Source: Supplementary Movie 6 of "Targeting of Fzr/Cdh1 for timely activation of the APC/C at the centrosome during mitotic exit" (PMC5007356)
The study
The authors use Drosophila to study where in the cell Fzr (Cdh1), an activator of the ubiquitin ligase APC/C, is located, how it relates to the centrosome component Spd2, and whether this location matters for APC/C activity.

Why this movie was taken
It is the mutant half of a pair comparing Cyclin B in neuroblasts (neural stem cells) of third-instar larval brains. The larvae lack endogenous Spd2 (spd2-null) and carry RFP-Spd2-DK, a version with its KEN-box and D-box motifs mutated; the companion movie uses RFP-Spd2-WT. Green is CycB-GFP, showing the amount and location of Cyclin B. Red is RFP-Spd2-DK, a centrosome component. One panel, live spinning disk confocal imaging, single optical sections. The printed clock (min:s) runs from -03:00 to 04:15 over 30 frames, about 15 s apart if evenly spaced; zero is probably anaphase onset, but the caption does not say so. Scale bar 5 µm.

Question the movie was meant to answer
How do the level and distribution of Cyclin B change over time in different parts of a dividing neuroblast carrying this Spd2 mutant?

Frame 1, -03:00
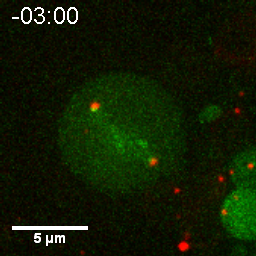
A larval brain neuroblast is in mitosis, with Cyclin B still present and its two centrosomes already at opposite spindle poles. Cyclin B activates Cdk1, which keeps the cell in mitosis. In other work, once kinetochores are attached and the checkpoint is satisfied, APC/C with Fzy (Cdc20) starts to ubiquitinate Cyclin B for destruction, allowing mitotic exit, while Fzr (Cdh1) acts mainly later. In fly embryos, Cyclin B loss begins near centrosomes and spreads along the spindle, so where the APC/C activators sit may matter. KEN and D-boxes are motifs that APC/C activators recognise. Mutating them in Spd2, the only Spd2 here, therefore asks whether Spd2 helps position Fzr at centrosomes and so influences local Cyclin B removal.

Now RFP-Spd2-DK marks two compact centrosomes about 5 µm apart, so the mutant protein still reaches them. CycB-GFP fills the cytoplasm, is enriched along the spindle between them, and overlaps the centrosomes, most clearly on the spindle-facing side of one. Brighter patches near mid-spindle, one off toward a pole, are probably kinetochore or chromosome-associated Cyclin B. This suggests prometaphase or metaphase, though chromosomes are unlabelled. A neighbouring cell holds more Cyclin B, probably reflecting a different cell-cycle stage.

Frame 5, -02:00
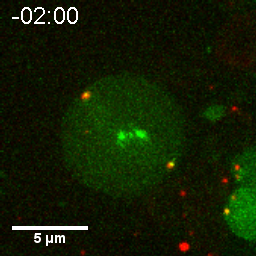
The neuroblast is still building its spindle, with Cyclin B concentrating mid-spindle and no sign yet of wholesale destruction. The RFP-Spd2-DK centrosomes move steadily apart, from about 5 to 7 µm, and end near the cortex. Kinesin-5 sliding of antiparallel microtubules and dynein pulling from the cortex probably drive this, although a spindle tilting into the optical section could contribute.

Cyclin B meanwhile condenses from diffuse mid-spindle patches into two bright clusters with a weaker bridge, as its signal along the rest of the spindle becomes less distinct. The clusters shift from lying largely along the spindle axis to crossing it obliquely, which fits chromosomes congressing toward a metaphase plate. They are probably kinetochore or chromosome-associated pools; in human cells, Cyclin B1 binds unattached kinetochores through Mad1. Cyclin B also persists at both centrosomes as small foci beside or overlapping Spd2, while the cytoplasmic pool changes little.

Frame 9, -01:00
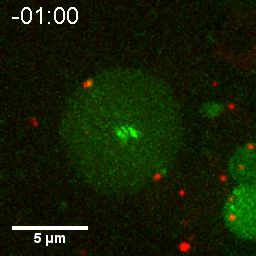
The neuroblast appears to be finishing chromosome alignment while its spindle rocks and turns, and Cyclin B has not been lost cell-wide. The RFP-Spd2-DK centrosomes separate only slightly further, to about 7.7 µm, so elongation has slowed, but the axis between them swings by roughly 15°, mostly in one 15 s step after -01:30, as one centrosome moves along the cortex, partly back and forth. Dynein pulling on astral microtubules is a likely cause; neuroblasts use such forces to align the spindle with their polarity axis.

The mid-spindle Cyclin B clusters draw closer and resolve into short streaks running roughly along the new axis, as expected if kinetochores or their attached microtubules carry this pool. Their persistence, with a steady cytoplasmic pool, argues against extensive Cyclin B destruction yet.

Centrosomal Cyclin B may already be starting to fall. At the steadier pole it drops by about half after -01:45 and stays low, while Spd2-DK there hardly changes, so loss of focus is an unlikely cause. At the moving pole it swings widely and was still strong at -01:15; its offset from Spd2 flips sides, so motion between channel exposures could contribute there.

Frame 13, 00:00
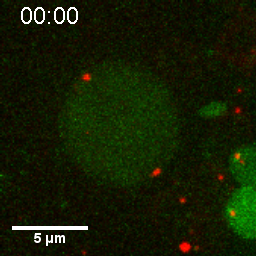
The neuroblast is now clearing its localised Cyclin B, probably because the last kinetochores have attached, the checkpoint has switched off and APC/C with Fzy is active. The mid-spindle pool collapses fastest: it fades steadily from -01:00, is a small remnant by -00:30 and is essentially gone by -00:15. Centrosomal Cyclin B, already reduced at one pole, stays roughly level until -00:30, then is lost from that pole by -00:15 and from the other by 00:00.

The cytoplasmic pool dims only by about a seventh while the neighbouring cell stays bright, which argues against bleaching. Destruction is the likely cause, but release from kinetochores and centrosomes could contribute, since a small released pool would be diluted.

The two local pools therefore disappear almost together, so this cell gives no clear case against the centrosome-first loss described in fly embryos. Nor does it resemble fly S2 cells, where the centrosomal pool outlasts anaphase onset (PMC6706241). The companion RFP-Spd2-WT cell also loses its centrosomal and mid-spindle Cyclin B over about the last minute before 00:00, so a centrosomal delay in the mutant is not evident. The centrosomes remain nearly 8 µm apart, so anaphase spindle elongation is not yet evident.

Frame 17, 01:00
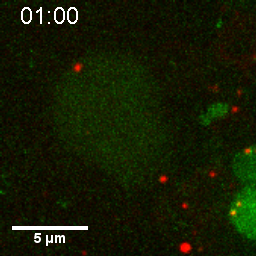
The neuroblast has entered anaphase and is elongating while destruction continues in its cytoplasmic Cyclin B pool. Its RFP-Spd2-DK centrosomes begin separating just after 00:00 and move from nearly 8 to just over 9 µm apart, supporting zero as anaphase onset. Falling Cdk1 activity probably permits this: phosphatases reverse Cdk1 phosphorylation, so midzone microtubules can slide apart while cortical dynein pulls the poles. The cell lengthens with the spindle and may be narrowing toward one pole, fitting a neuroblast's asymmetric division, but no clear furrow has formed.

Cytoplasmic Cyclin B dims by about a quarter over this minute, to roughly two-thirds of its metaphase level, while neighbouring cells stay much brighter, so proteolysis is more likely than bleaching. Both neuroblast centrosomes lack distinct Cyclin B foci, whereas neighbours retain Cyclin B at their Spd2-DK centrosomes. The mutant therefore does not block centrosomal clearance. The lingering cytoplasmic pool is probably normal kinetics rather than weakened Fzr: the companion RFP-Spd2-WT cell also keeps about two-thirds at this time.

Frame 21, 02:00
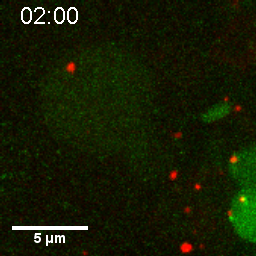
The neuroblast is moving through late anaphase, probably starting to divide asymmetrically, with roughly half of its metaphase cytoplasmic Cyclin B still present. Spindle elongation slows: the RFP-Spd2-DK centrosomes gain about 0.5 µm, to nearly 10 µm, mostly before 01:45, and their axis turns by several degrees. The larger part of the cell rounds up, while a narrower, fainter lobe extends toward the other centrosome. This fits a cortical actomyosin ring beginning to contract off-centre, separating a large neuroblast from a small ganglion mother cell, although without a membrane marker the furrow is inferred.

Cytoplasmic Cyclin B dims only slightly further, by a little over a tenth, with no pool returning at the centrosomes. Spd2-DK stays bright there, and becomes somewhat brighter in the larger part, so the centrosomes remain in the section and their lack of Cyclin B is real. Neighbouring cells again keep Cyclin B, including at some of their centrosomes. The slow cytoplasmic phase contrasts with the abrupt loss of the local pools. APC/C, by now probably increasingly Fzr-driven, could still be removing the residue. The companion RFP-Spd2-WT cell falls slightly lower by this time, a difference too small in one pair of cells to show weakened Fzr.

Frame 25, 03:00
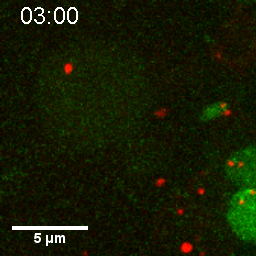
The neuroblast is probably in telophase, its spindle fully extended, as its cytoplasmic Cyclin B goes on draining slowly. The RFP-Spd2-DK centrosomes stay nearly 10 µm apart, so elongation has stopped. The one in the smaller lobe shifts about 1 µm sideways, mostly after 02:15, turning the axis by about 5°, perhaps as the contracting furrow repositions the presumptive ganglion mother cell. From 02:45 that lobe is a faint patch set off from the large cell by a darker gap, consistent with deepening constriction.

Cyclin B in the large cell falls by about a quarter or more to roughly 40% of its metaphase level, still clearly above background, and does not return to either centrosome. This gradual decline fits continued APC/C activity, but cannot by itself show whether Spd2-DK slows Fzr. The centrosome in the large cell meanwhile gains Spd2-DK signal, and the smaller lobe's does not, which could be unequal pericentriolar material or focus.

Two neighbours keep abundant Cyclin B, arguing against general bleaching. In one, a single Spd2 focus becomes a pair about 0.6 µm apart. Such a pair was also visible there before anaphase, so mobile centrosomes crossing the focal plane explain it better than a first separation.

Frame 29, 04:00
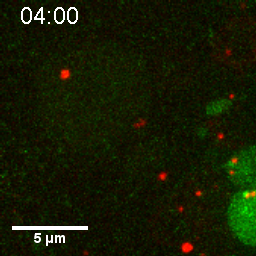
The neuroblast is still completing mitotic exit: Cyclin B in the large daughter has fallen to about a third of its metaphase level or slightly less, is fainter in the small one, and shows no return to either centrosome. Falling Cyclin B is what lets Cdk1 stay off, and continuing APC/C activity, probably with Fzr by this stage, would keep it from rebuilding. The decline over this minute is slow but measurable, so a substantial cytoplasmic pool outlasts spindle elongation.

The RFP-Spd2-DK centrosomes draw slightly closer, from about 9.6 to 9.3 µm, and their axis turns by roughly 5°. The large cell's centrosome shifts first, then the smaller one's. Relaxing cell shape and spindle disassembly could explain this. Both centrosomes keep Spd2, and the large cell's holds clearly more than it did at 01:00, so that neuroblast centrosome may be retaining or gaining pericentriolar material. Wild-type neuroblasts keep an active daughter centrosome at the apical cortex in interphase (PMC10074082).

In the brightest neighbour, Cyclin B remains abundant and concentrates beside its Spd2-DK centrosomes, so the dividing cell's loss is cell-cycle specific. In other neighbours, paired Spd2 foci move apart and partly back, as mobile centrosomes would, perhaps crossing the focal plane.

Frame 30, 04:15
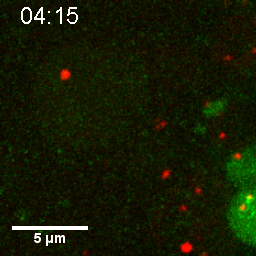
The neuroblast is late in mitotic exit but has not finished clearing Cyclin B: at the last frame its cytoplasm still holds roughly a quarter to a third of the metaphase level. Over this final 15 s any further loss is too small to separate from noise, and no Cyclin B returns to either centrosome. The RFP-Spd2-DK centrosomes stay about 9.3 µm apart, so the slight shortening does not continue. The smaller daughter's centrosome shifts about 0.2 µm and looks elongated, but it has looked so on and off since before anaphase, so this is no evidence of centriole separation.

The brightest neighbour keeps abundant Cyclin B. Its two Spd2 foci reorient and lie about 0.8 µm apart, from about 0.4, with Cyclin B concentrated at one. In the next cell, one of two foci disappears, probably by leaving the section. These shifts fit mobile centrosomes.

Overall, this cell loses its centrosomal and mid-spindle Cyclin B almost together and quickly before anaphase, then its cytoplasmic Cyclin B slowly. Spd2-DK does not block either phase, and the companion RFP-Spd2-WT cell follows nearly the same course.

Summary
Cyclin B keeps Cdk1 active and the cell in mitosis; APC/C destroys Cyclin B so that the neuroblast can divide and exit. From -03:00 to -01:00 the neuroblast builds and orients its spindle. Its RFP-Spd2-DK centrosomes separate from about 5 to 7.7 µm, while Cyclin B gathers into mid-spindle streaks, probably on kinetochores or their microtubules, and remains in the cytoplasm; at one centrosome it has already dropped by about half. Between -01:00 and -00:15 the mid-spindle pool disappears, probably because the checkpoint is satisfied and APC/C-Fzy acts. The remaining centrosomal pool is gone from one pole by -00:15 and the other by 00:00. The centrosomes then move apart again, supporting 00:00 as anaphase onset, and reach nearly 10 µm by about 02:00. Cytoplasmic Cyclin B drains much more slowly, perhaps increasingly through Fzr: about two-thirds of the metaphase level remains at 01:00, about 40% at 03:00 and a quarter to a third at 04:15. Meanwhile the cell becomes unequal in shape, consistent with asymmetric cytokinesis. Neighbouring cells keep Cyclin B, so general bleaching cannot explain the loss, and Spd2-DK remains at both centrosomes throughout.

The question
In this Spd2-DK neuroblast, Cyclin B loss has two phases. The local pools go quickly: centrosomal Cyclin B starts to dim at one pole after -01:45, the mid-spindle pool collapses from -01:00 to -00:15, and both are indistinct by 00:00. The cytoplasmic pool follows slowly and is still measurable when the movie ends. No centrosomal pool returns. In the companion RFP-Spd2-WT neuroblast, the centrosomal and mid-spindle pools also vanish by 00:00, and the cytoplasm falls to about 65%, 46%, 35% and 26% of metaphase at 01:00, 02:00, 03:00 and 04:00, against about 66%, 58%, 40% and 35% here. Mutating Spd2's KEN and D-boxes therefore neither blocks Cyclin B loss nor clearly delays it. The slightly slower late tail is not convincing, because the WT spindle began elongating about 30 s earlier on its clock, background haze differs, and there is one cell of each. Single optical sections and moving centrosomes also limit the timing, and Fzr itself is not shown.

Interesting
The mid-spindle Cyclin B sharpens into short streaks by -01:00, just before it vanishes. This could be a kinetochore pool held until final attachment, as in human cells, where Cyclin B1 leaves kinetochores on microtubule attachment (PMC6446853). I am fairly confident of the pattern, less so of its location. Imaging Cyclin B with kinetochore and Mad1 markers, with and without proteasome inhibition, would separate release from destruction.

The Spd2-DK signal at the larger daughter's centrosome rises by more than half between 01:00 and 04:15, while the smaller daughter's does not rise. This could reflect unequal pericentriolar material, since the neuroblast normally keeps an active daughter centrosome and APC/C with Fzr limits Spd2 levels (PMC10074082). Confidence is moderate for the rise and low for the cause, because focus could differ. Z-stacks with a centriole marker, compared with Spd2-WT, would test it.

A Cyclin B-rich neighbour shows Cyclin B at its Spd2 foci, which change position over minutes. It may be preparing for mitosis, with Cyclin B loading onto mobile centrosomes. I am confident of the overlap but unsure of the stage. Longer three-dimensional imaging with chromosome and nuclear-envelope markers would resolve this.

